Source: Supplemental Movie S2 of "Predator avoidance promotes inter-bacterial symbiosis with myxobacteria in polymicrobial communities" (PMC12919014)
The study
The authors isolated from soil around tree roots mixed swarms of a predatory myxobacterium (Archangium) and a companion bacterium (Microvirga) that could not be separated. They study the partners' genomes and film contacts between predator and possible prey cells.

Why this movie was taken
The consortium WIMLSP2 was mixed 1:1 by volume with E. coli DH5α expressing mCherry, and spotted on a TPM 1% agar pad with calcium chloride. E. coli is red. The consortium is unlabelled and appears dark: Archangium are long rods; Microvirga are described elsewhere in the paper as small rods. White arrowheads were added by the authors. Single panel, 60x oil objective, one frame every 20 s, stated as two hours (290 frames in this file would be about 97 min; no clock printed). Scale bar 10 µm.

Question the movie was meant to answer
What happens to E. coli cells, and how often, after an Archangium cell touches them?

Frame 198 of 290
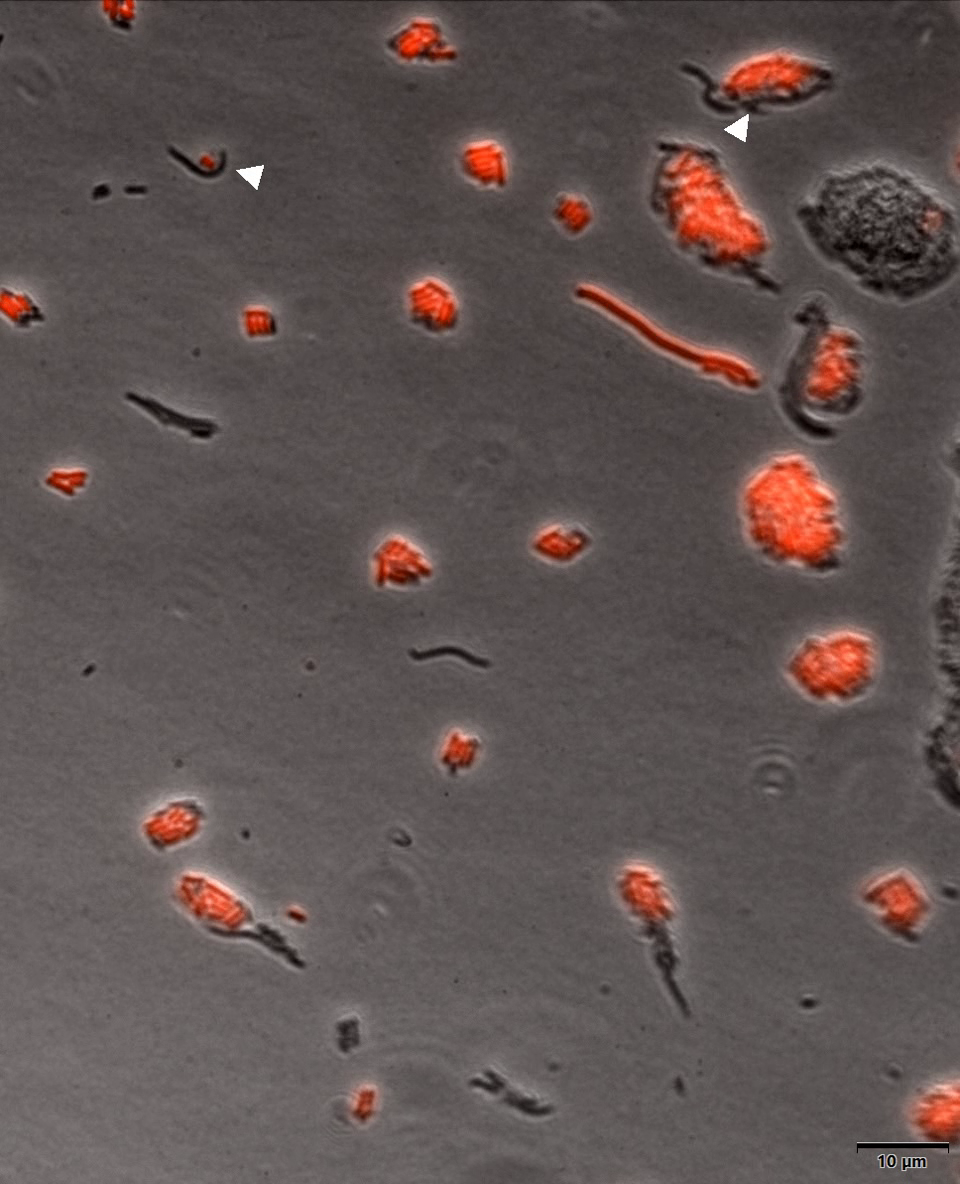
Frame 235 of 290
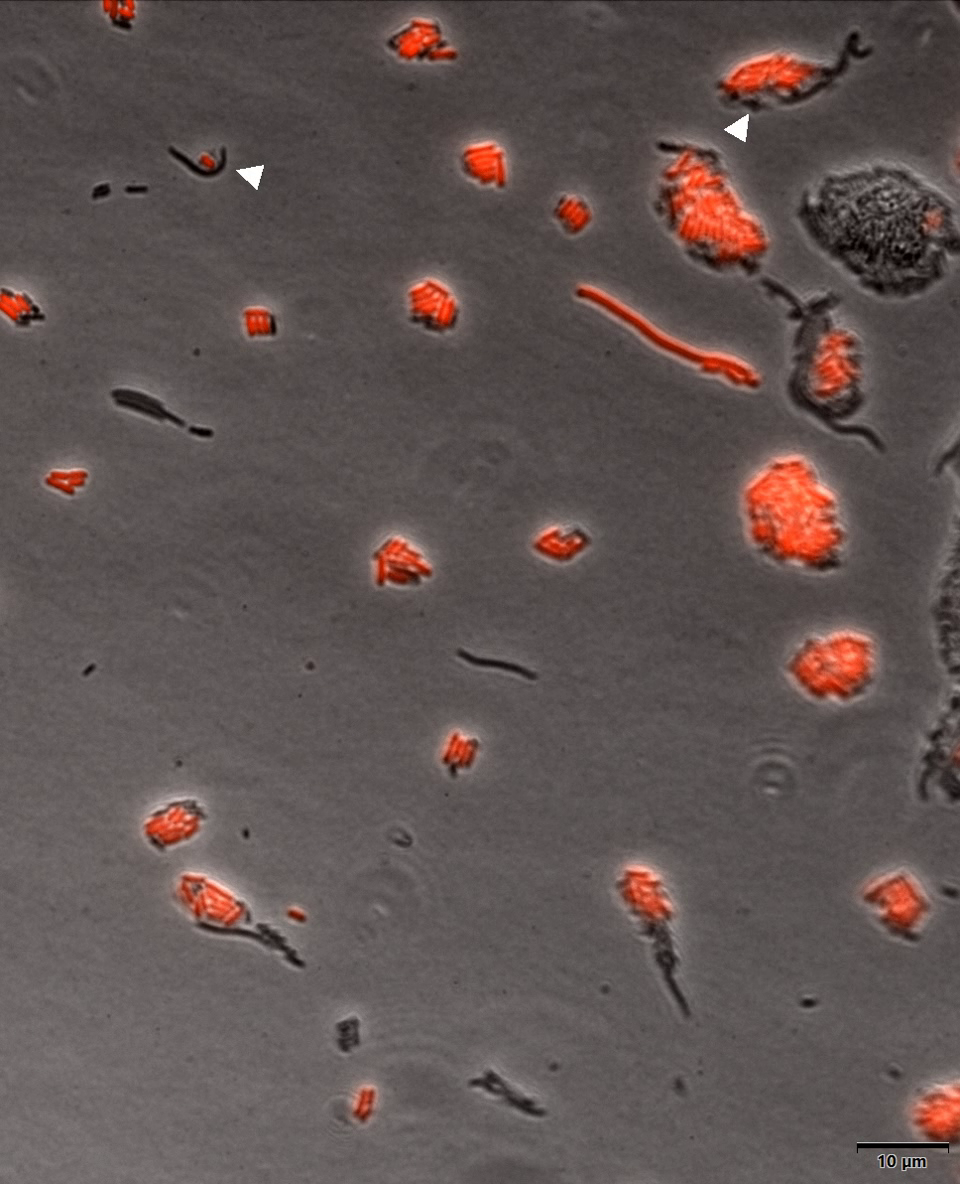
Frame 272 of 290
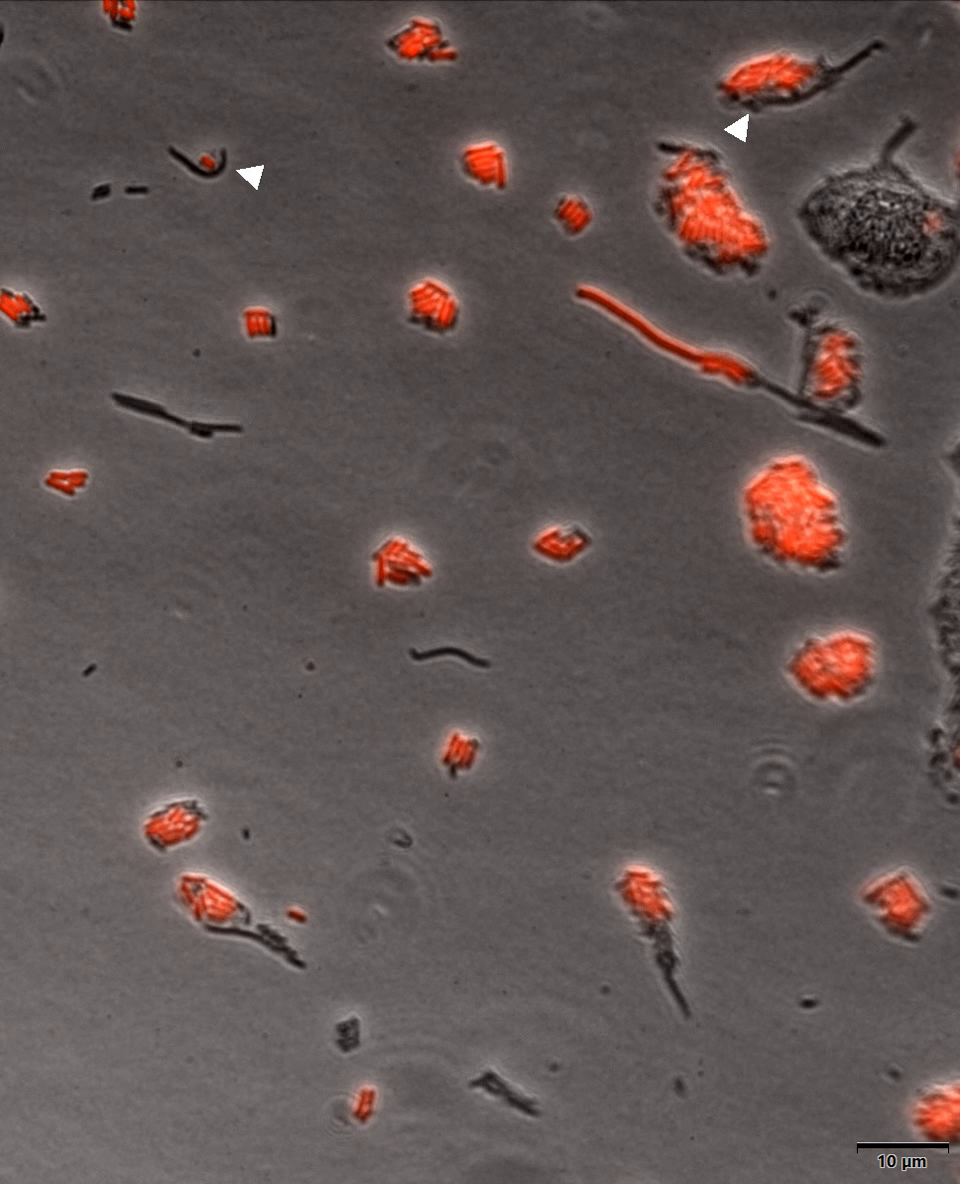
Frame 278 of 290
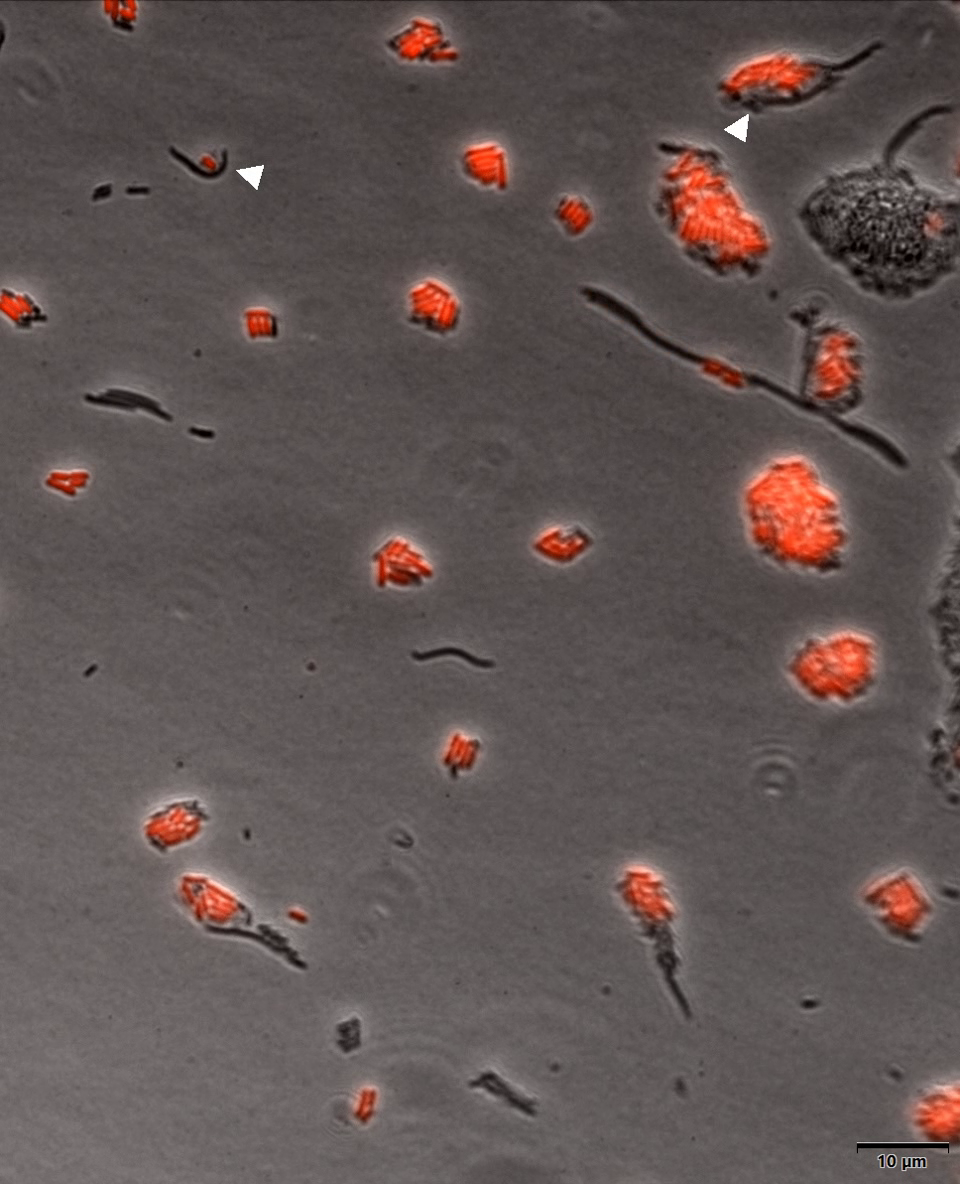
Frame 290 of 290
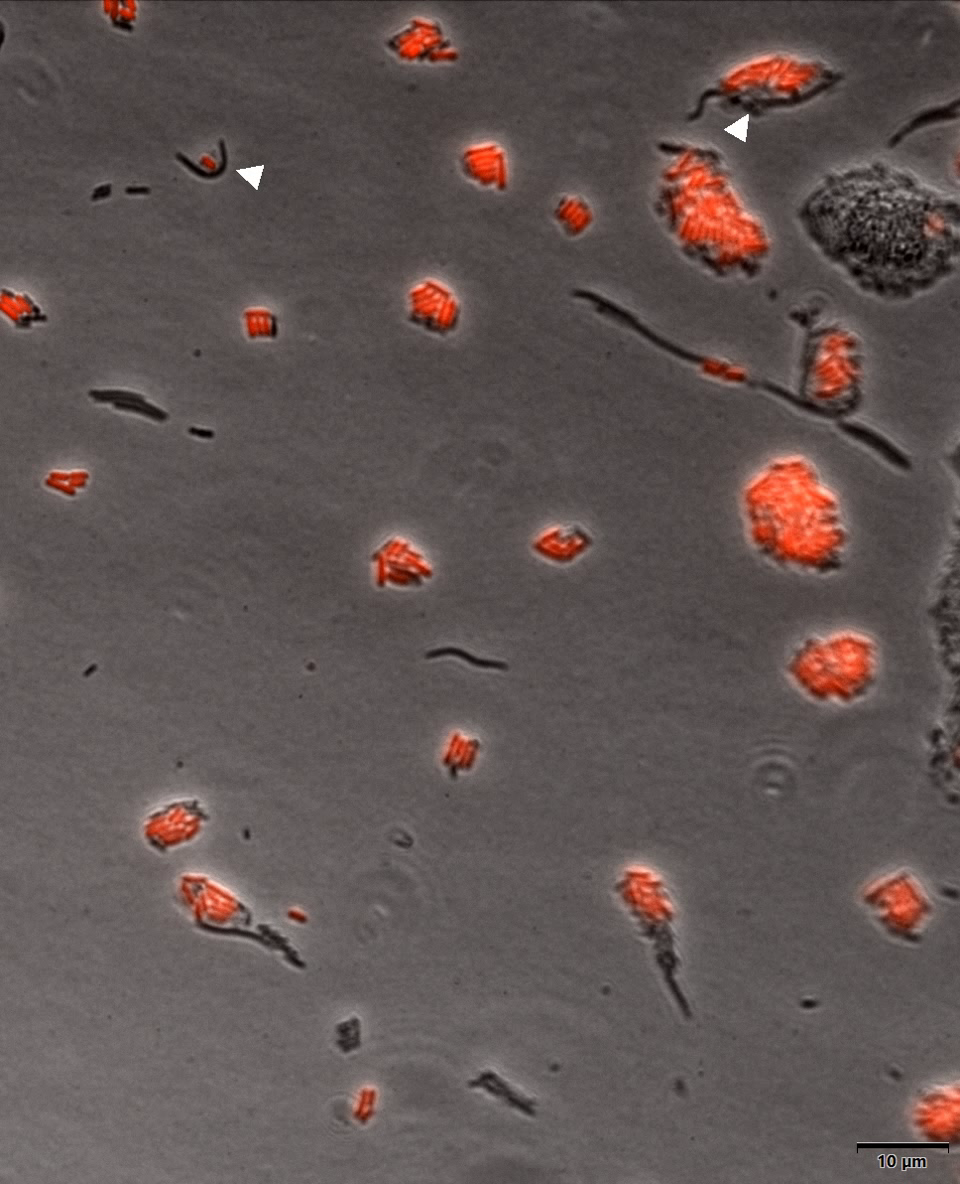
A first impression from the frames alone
Whole filament drains while the predator is still gliding, with tip recoil ahead of the rod. A rod slides along the filament. The far tip pulls back by a little under 1 µm while the rod's front is still 2-3 µm short of it. mCherry then fades over the whole length within about 40-60 s instead of following the rod as a moving front. This suggests one local breach released turgor and drained a shared cytoplasm. A 20 µm undivided cell works here as a natural leak detector: it separates puncture from surface digestion and shows that a predator need not stop to kill. In M. xanthus, contact-dependent killing is usually described with pausing. The breach site is not visible, and the rod paused at the near end first, so a delayed hit from that pause is an alternative.

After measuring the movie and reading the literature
Long prey cell empties all at once
In one event, a roughly 20 µm long E. coli filament shortened at its far tip ahead of a gliding predator and lost its red protein along its whole length within about a minute; because the predator had first rested at the other end for about two minutes, this does not show killing without stopping.

What was not tested comes first: nothing here images the breach, turgor or membrane potential, and this is one event at 20 s sampling in a compressed composite.

Archangium kills some of the E. coli it touches. This event shows how one long prey cell failed. The filament, about 20 µm long, had lasted about 90 minutes, although a rod lay along it and slid down it in frames 1-26 and another touched its near end soon after. Contact alone was not enough.

At frame 264 a rod touched the near end and stayed about two minutes. At 268 a short red piece at that end vanished by itself. From 270 the rod glided along the filament at 2-4 µm per frame. Red under and around it held within 2% until 275. In 276 the far tip pulled back 0.4 µm in phase and 1.0 µm in red, with the rod still about 2-3 µm short of it, and the zones had lost 9-22%. In 277 they held 24-32%, in 278 at most 2%. Reference colonies were stable and small cells beside the filament stayed red. The observation is confirmed.

Loss over the whole length without a moving front fits one shared cytoplasm opened at one place, and the recoil fits loss of turgor; both are inferences. In movie S4 one filament attacked by M. xanthus lost its three segments separately, 2 of 3 within one frame and 1 of 3 gradually. The gradual one shows that sudden emptying is not universal.

The claim that a predator need not stop to kill is not supported. The rod did rest, and the red piece beside it died there. Remaining red was lowest towards that end in 276 and 277. Splitting by rod cover shows the dip in the uncovered near stretch, while the stretch under the rod is flat or slightly reversed. A breach near the resting place is favoured at about 0.55; a strike in passing remains at about 0.25. A second rod at the same end could also be responsible.

The 6 sharp losses found by one detector in this movie all lie beside dark cells, so spontaneous lysis is unlikely.

The source paper counts lysis (139 of 502 contacts) and does not describe this event. In M. xanthus, pause, lag of minutes, sudden protein loss and wall holes at contact sites are published. What is left is the long prey and the rod having moved off before it failed. Faster imaging of induced filaments with a wall label would settle it.

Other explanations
1. Strike by the gliding rod without a stop. For: emptying starts while it moves. Against: earlier rest, lowest red behind the rod, published kills follow a pause. About 0.25.
2. The second rod at the near end made the hit (part of the near-end reading). For: present from about 271-272. Against: little time before 276. About 0.2.
3. Surface digestion along the track. Against: no moving front, red unchanged under the rod until 276. About 0.03.
4. Spontaneous or light-induced lysis. Against: 6 of 6 sharp losses found by one detector in this movie, this one included, lie beside dark cells (two are at the blurred image edge). The detector misses small or partial losses and no isolated cell was scored by contact. About 0.05.
5. Display, bleaching or flicker. Against: reference colonies stable. Below 0.01, though the frame 254 dip stays unexplained.
6. Several septate cells dying together. In S4 segments died at different times. About 0.05; no wall or septum label here.

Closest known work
Nearest: PMC8460266 (opened). M. xanthus pauses on E. coli, then cytosolic mCherry or GFP disperses at once (n=20 cells), attributed to plasmolysis, with holes in labelled peptidoglycan at contact sites; the predator moves on after lysis. Same: sudden loss after a pause, local breach. Left as new here: long prey, Archangium, and the rod leaving its resting place before the loss (1 event).
PMC12075869 (opened): Kil pilus visible about 1 min after the pause, lysis within another minute. Same order, shorter than the 4 min here.
PMC13293253 (opened): journal version of the source, rates only.
Zhang et al. 2020 on solitary predation is cited in PMC8460266; not found by search, not read. No paper on filamented prey as a leak reporter came up in the searches made.

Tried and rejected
Flicker or bleaching: reference colonies stable. Drift as recoil: rejected. Travelling dark front: absent. Rod cover as the cause of the gradient: tested by splitting covered and uncovered stretches; not sufficient, but the covered stretch gives no support to a gradient. Display offset as its cause: judged inadequate by arithmetic, not by raw data. Contact alone is enough: against it, a rod lay along or slid down the filament in frames 1-26 and another touched the near end at about 20-34, without loss. Two different cells as resting and gliding rod: strips 266-273 favour one rod that advances and a second that replaces it; identity is not certain in the crowd. Red losses away from predators: none among 6 detected.

